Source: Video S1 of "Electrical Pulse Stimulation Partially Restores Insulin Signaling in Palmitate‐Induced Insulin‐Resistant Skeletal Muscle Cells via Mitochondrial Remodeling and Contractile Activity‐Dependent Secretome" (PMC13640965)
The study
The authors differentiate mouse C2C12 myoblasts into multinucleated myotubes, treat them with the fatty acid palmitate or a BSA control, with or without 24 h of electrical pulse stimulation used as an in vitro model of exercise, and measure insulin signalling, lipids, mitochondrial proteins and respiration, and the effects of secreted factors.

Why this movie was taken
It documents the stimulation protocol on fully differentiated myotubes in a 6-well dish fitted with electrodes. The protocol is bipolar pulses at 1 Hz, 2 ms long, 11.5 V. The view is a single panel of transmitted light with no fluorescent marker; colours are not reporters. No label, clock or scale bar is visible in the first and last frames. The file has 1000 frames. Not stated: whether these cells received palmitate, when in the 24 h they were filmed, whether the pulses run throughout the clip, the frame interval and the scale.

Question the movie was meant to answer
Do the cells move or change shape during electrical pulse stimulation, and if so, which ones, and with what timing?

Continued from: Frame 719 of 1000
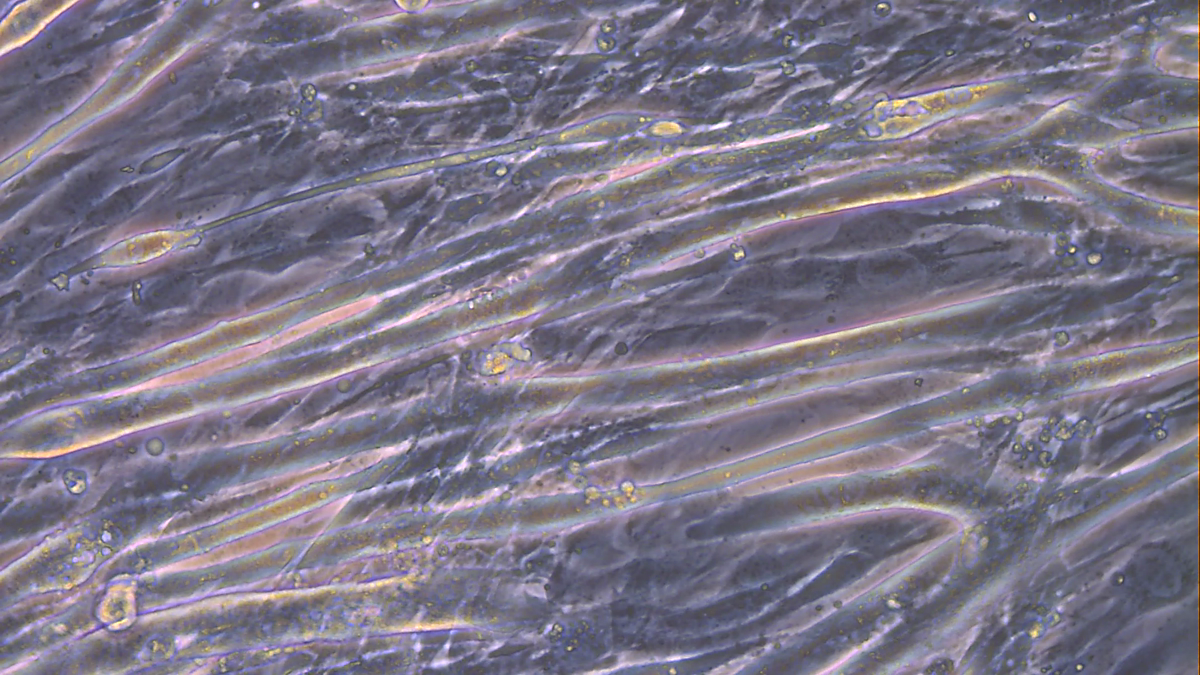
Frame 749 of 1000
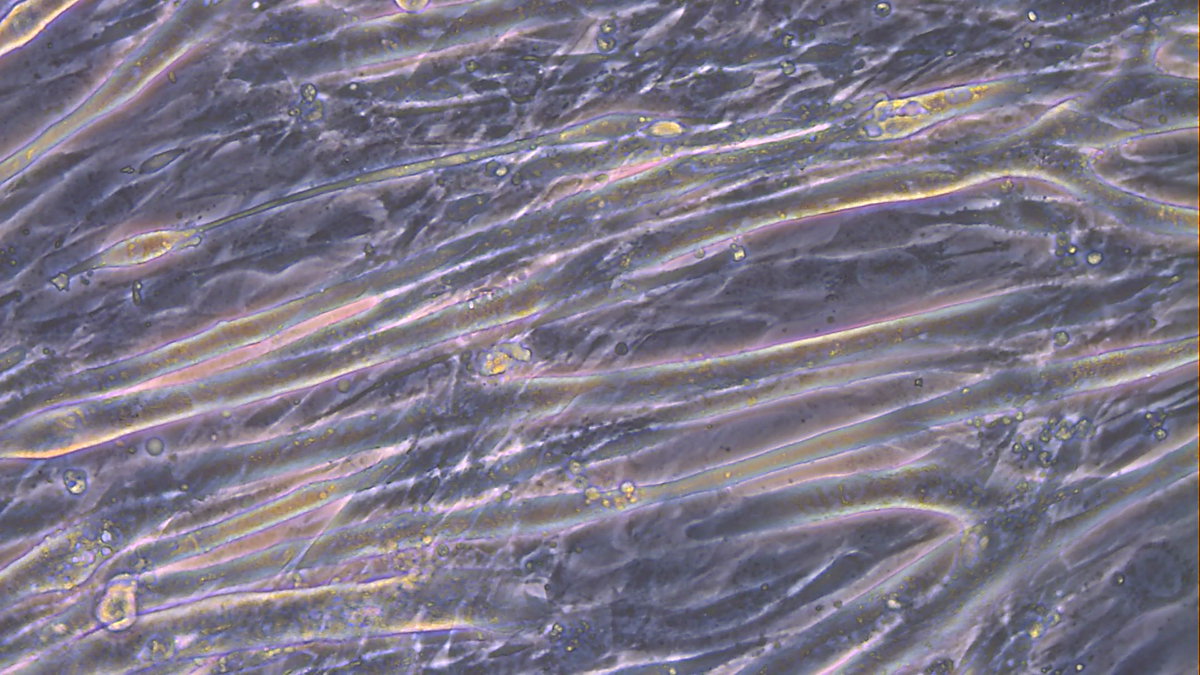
The forked myotube near the edge of the culture, far from the bundle followed earlier, makes one brief twitch and relaxes. Its arch shifts farther than the bundle's round vesicle does, and the crotch of the fork somewhat less, at frame 724. The arch is mostly back by 729, the crotch follows, and both are settled well before 749. Frame 724 falls about 30 frames after the bundle's displacement at 693, so this cell appears to contract on the same beat.

Distant myotubes firing together would fit a field stimulus that depolarises many membranes at once. Electrical coupling or pulling through the cell layer could also link them, but the paired vesicles and flat cell just below the arch barely move, which argues against broad dragging. The nearby parts of the cables farther below shift little, so shortening probably differs between myotubes or along them, perhaps with sarcomere maturity or attachment. The fork returns to its starting shape, with no sign of contracture; calcium and the pulses themselves remain unseen.

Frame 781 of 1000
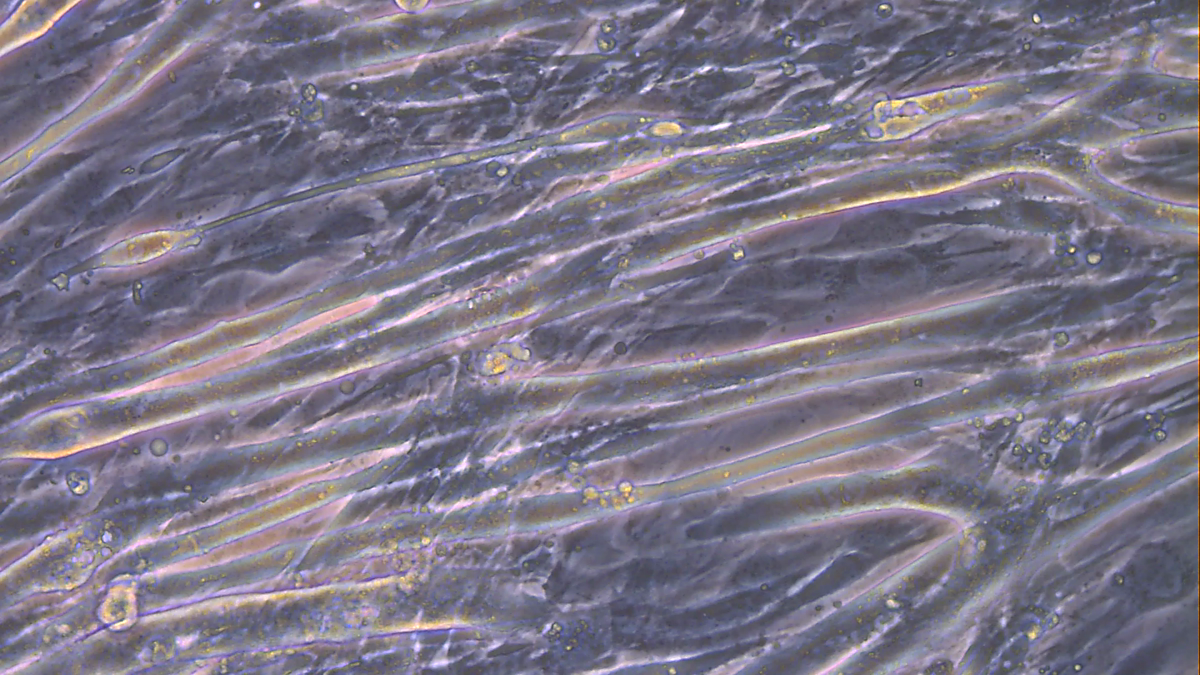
The myotube bundle twitches, rests, then twitches again, and frame 781 catches it in the second contraction. The round vesicle between the cables is displaced along the long axis at frame 754, back by 760, still through 776, and displaced the same way at 781. The displaced samples are 27 frames apart, which fits the 30-frame cycle given the sparse sampling.

At 781, the vesicle and the rounded body by the lower cable shift one way, while the granule cluster on the long myotube farther along moves the other way. That convergence supports active shortening between them. The rounded body is probably tugged by the cable it touches, whereas the spindle-shaped cell still barely moves. The distant fork is also altered at its crotch at 781. Shortening in both places in a single frame favours a common trigger, probably the field pulse, but electrical coupling or mechanical pull remains possible.

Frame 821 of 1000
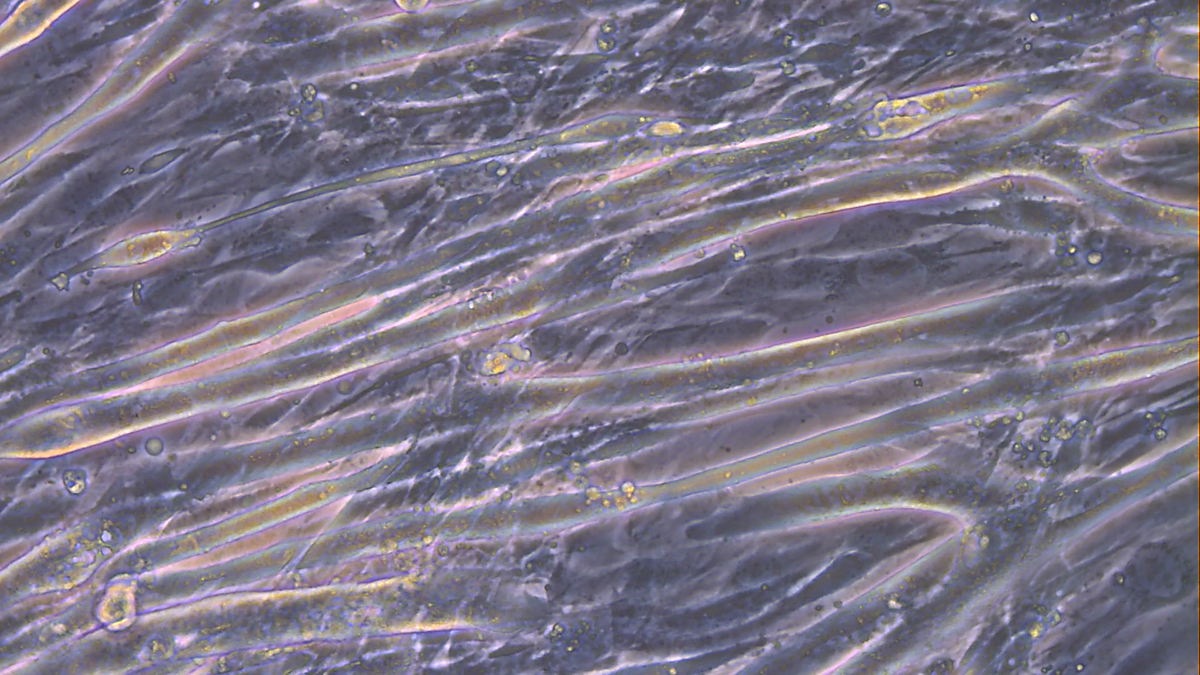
The myotube bundle relaxes from the contraction at frame 781, rests, then twitches once more and is back at rest by frame 821. The round vesicle between the cables has returned by 791 and stays still through 810. It jumps along the long axis by 813, is mostly back at 817 and settled at 821. Frame 813 falls about four 30-frame cycles after 693, so the uneven spacing of the last displaced frames (27, then 32) probably comes from sampling rather than a wandering pacemaker.

Between 781 and 821, the vesicle and the granule cluster farther along the long myotube move apart, the reverse of the convergence seen at 781. The broad cable end also loses its bulge. Both fit a muscle cell re-extending and thinning as crossbridges detach, though calcium is not measured. The spindle-shaped cell hardly moves, so it is neither visibly contracting nor strongly coupled to its neighbours. The distant fork's crotch has also shifted back, consistent with a shared trigger, probably the field pulse.

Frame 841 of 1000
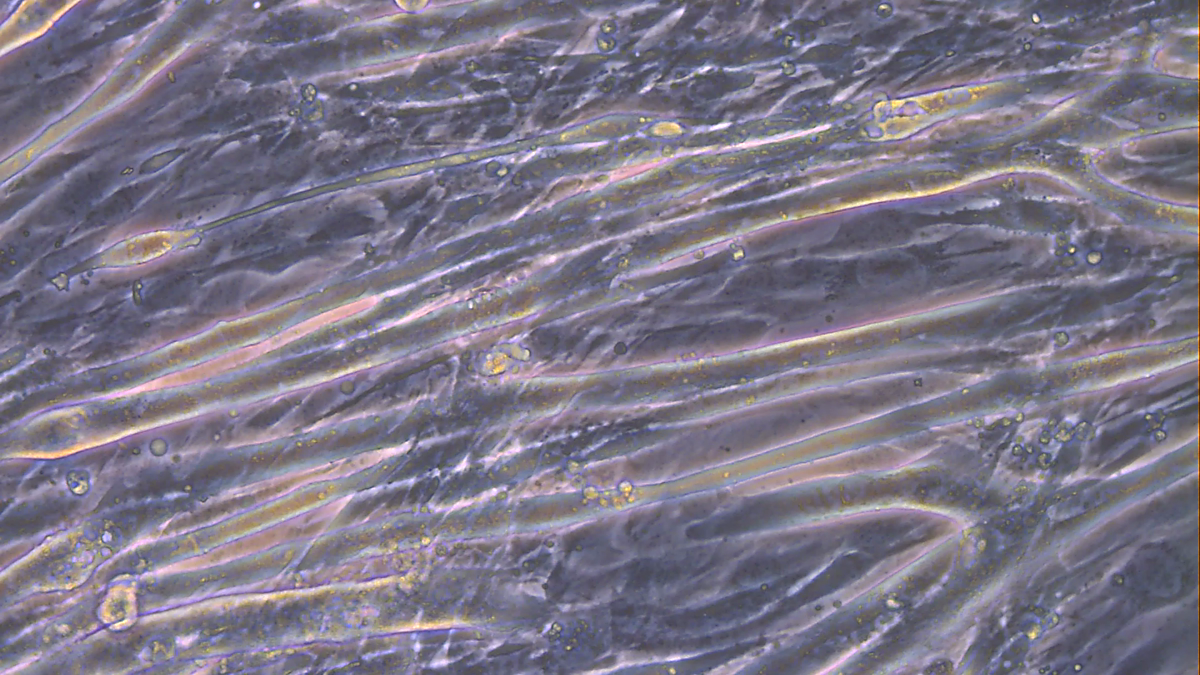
The myotube bundle stays relaxed through frame 838, then fires again, so frame 841 catches it close to peak shortening. The round vesicle between the cables does not move from 821 to 838 and is displaced along the long axis at 841. A full rest followed by a jump within about three frames fits an excitable trigger that opens RyR1 abruptly, rather than slow calcium build-up; calcium itself is unseen.

The vesicle and the rounded body touching the lower cable shift one way, while granules farther along that cable shift slightly the other, again placing active shortening between them. The broad cable end bulges, and the fork's crotch and the hairpin's bend are also displaced, so several separate myotubes probably fire together. The spindle-shaped cell stays still.

Frame 841 lies 27 cycles of 30 frames after the shortened state at 31. Such steadiness favours pulse pacing, though the pulses are not shown.

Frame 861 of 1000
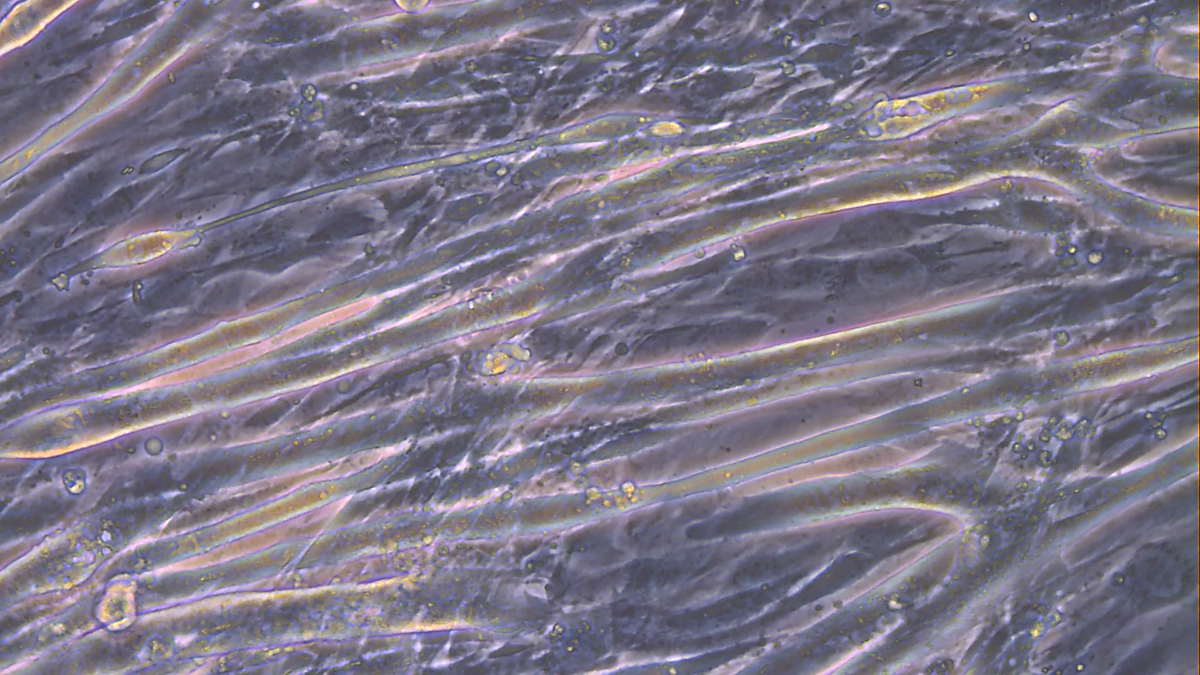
The myotube bundle comes down from the contraction caught at frame 841 and then rests, showing the relaxation half of the cycle. The round vesicle between the cables is still close to its displaced position at 844, most of the way back by 848, and nearly still through 861. The displacement hardly grows after 841, so the cells had almost reached peak shortening by then. Return takes longer than the jump of about three frames, which fits calcium uptake by SERCA and crossbridge detachment being slower than release; neither is measured here.

From 841 to 861 the vesicle and the granules farther along the lower cable move apart, and the broad cable end loses its bulge, as expected when shortened cells lengthen. The fork's arch and the blunt granular myotube end near it also change shape, which suggests that they relax in the same phase. The spindle-shaped cell stays still, so visible contraction remains selective.

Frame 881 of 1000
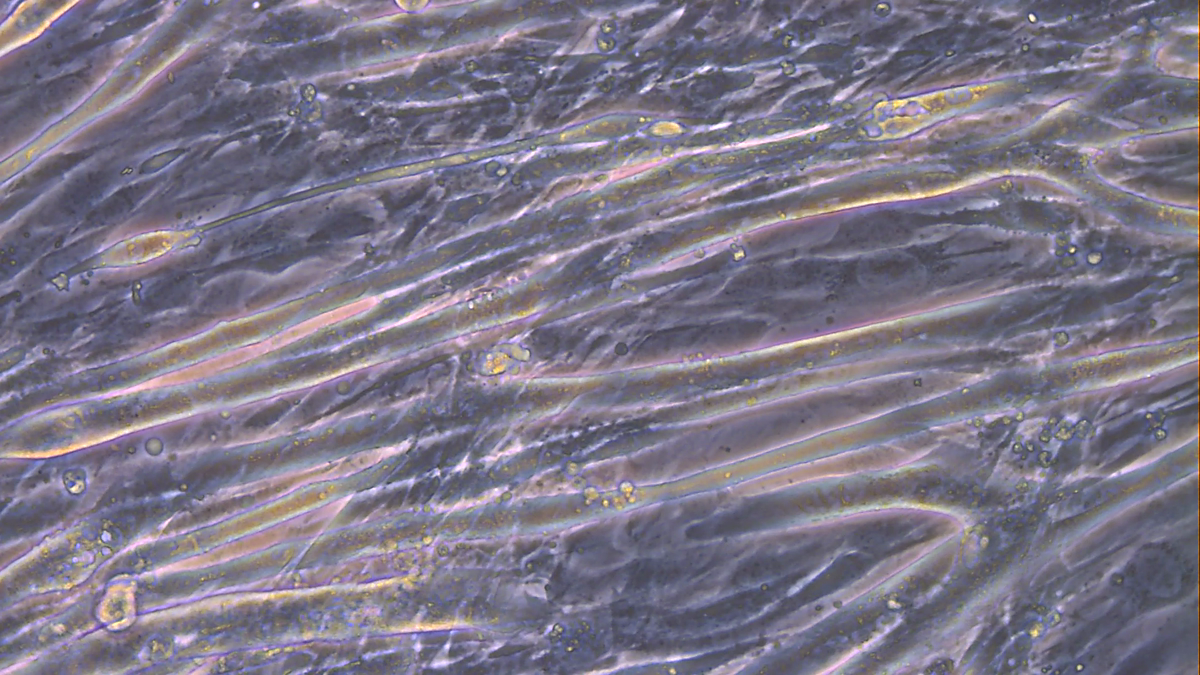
The myotube bundle completes one more full twitch, and its time course overlays the previous one. The round vesicle between the cables rests through frame 868, is displaced along the long axis at 871, stays there at 874, is mostly back at 878 and settled at 881. The displaced, held and returning positions come 30 frames after their counterparts at 841, 844 and 848, so both the interval and the shape of the contraction repeat.

The hold at 871 to 874, like those at 841 to 844 and 420 to 423, makes a brief plateau a regular part of the twitch. Crossbridges probably keep cycling for a moment until SERCA lowers calcium enough to release them, though repeated frames blur its length. The rounded body and a second vesicle nearer the upper cable shift the same way and return, whereas the spindle-shaped cell stays still. An unchanged resting shape shows no contracture, and near-identical beats favour pulse pacing without proving it.

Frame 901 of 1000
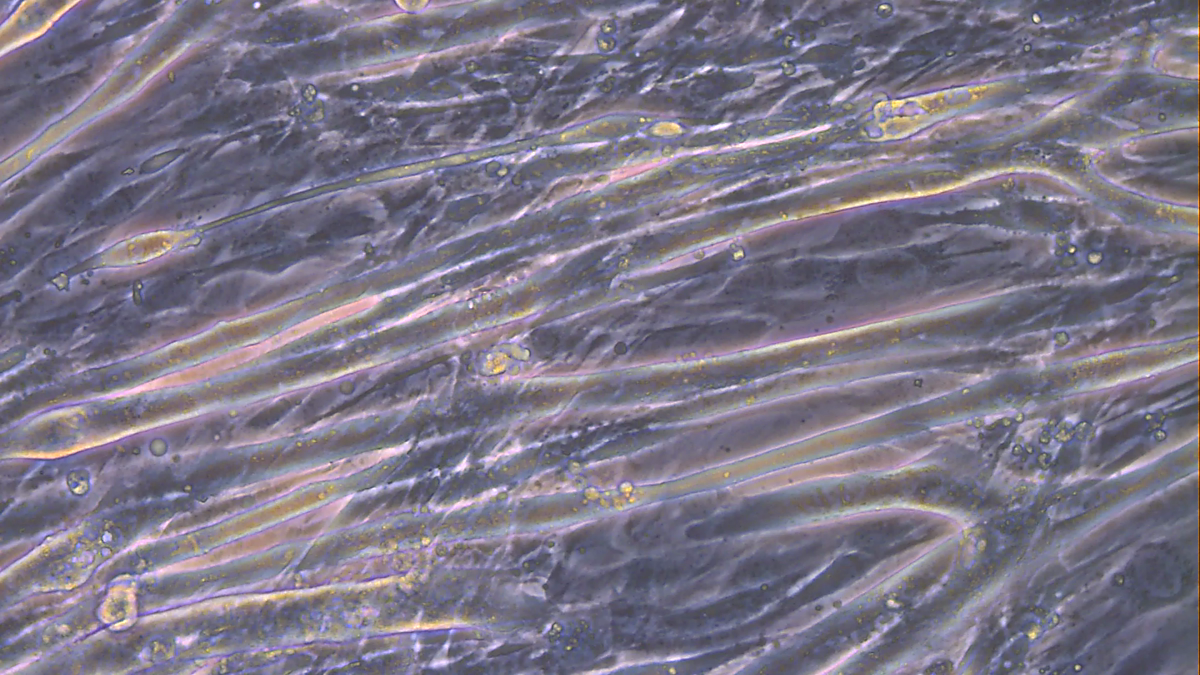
The myotube bundle stays relaxed for most of this interval and then fires again, so frame 901 shows it shortened. The round vesicle between the cables is still from 881 to 898, then displaced along the long axis at 901 by about as much as at 871. Displaced frames at 841, 871 and 901 now give two successive 30-frame intervals, with any jitter smaller than the sampling gap of about three frames.

The quiet rest shows neither a slow creep nor an extra twitch. Resting calcium is therefore probably too low to drive visible shortening until the next depolarisation opens RyR1, giving one contraction per trigger; neither calcium nor the pulses are seen.

The broad cable end bulges again, the rounded body is tugged the same way as the vesicle, and the distant fork's crotch and blunt granular myotube end change shape in the same frame. The spindle-shaped cell stays still. This again favours a shared field stimulus acting on contractile myotubes, though electrical or mechanical coupling could contribute.

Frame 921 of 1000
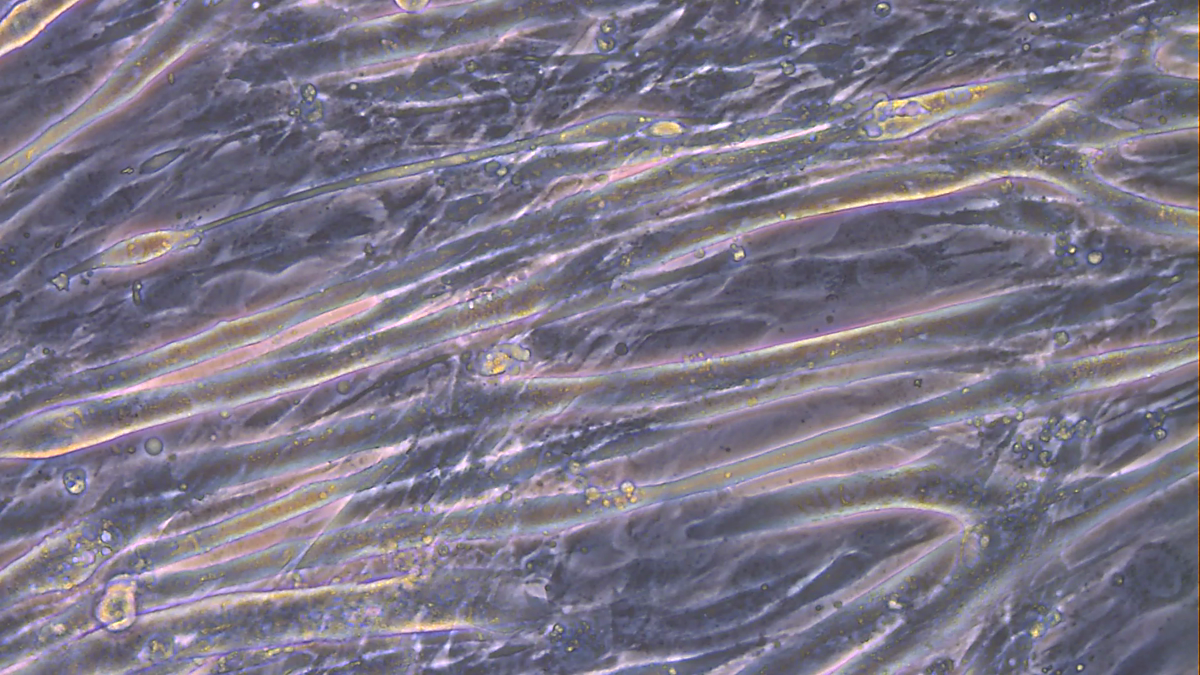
The myotube bundle relaxes from the contraction at frame 901 and then rests, for the third closely sampled twitch in a row with the same time course. The round vesicle between the cables is still displaced at 904, back by 908 and motionless through 921, matching the hold and return at 844 to 848 and 874 to 878.

The quiet period occupies most of each cycle, which probably gives SERCA time to reload the sarcoplasmic reticulum, so each trigger releases a similar amount of calcium. That would explain why the excursion neither grows nor fades from beat to beat, though calcium is not measured.

Granules farther along the long myotube shift slightly away from the vesicle as the broad cable end loses its bulge, as expected when shortened cells re-extend. The fork's crotch and the blunt granular myotube end also change shape, while the spindle-shaped cell stays still. A shared pulse acting on selected, contractile cells remains the likeliest explanation.

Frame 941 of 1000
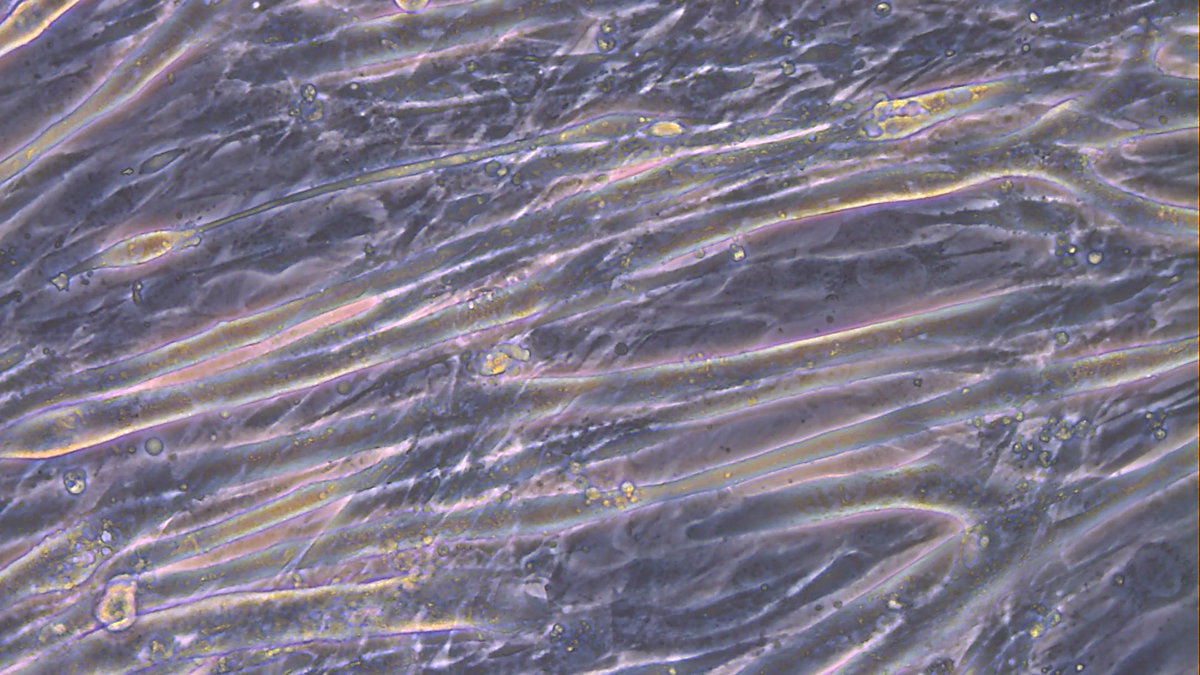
The myotube bundle completes another full twitch and relaxes, so frames 921 and 941 show the same resting state on either side of it. The round vesicle between the cables is still through frame 928, displaced along the long axis at 931 and 934, mostly back at 938 and settled at 941. Displaced frames at 841, 871, 901 and 931 make four evenly spaced beats, and 931 lies thirty 30-frame cycles after the shortened state at 31.

The smaller vesicle near the upper cable moves and returns with the round one but less than half as far, while the spindle-shaped cell stays still. Both vesicles are probably carried by contracting cables, and the difference suggests that tissue between them shortens rather than sliding as a block. Each beat costs ATP for myosin and SERCA, the metabolic load that makes pulsed myotubes a model of exercise. The myotubes appear to meet it here without weakening, though force and energy use are not measured and the pulses remain unseen.

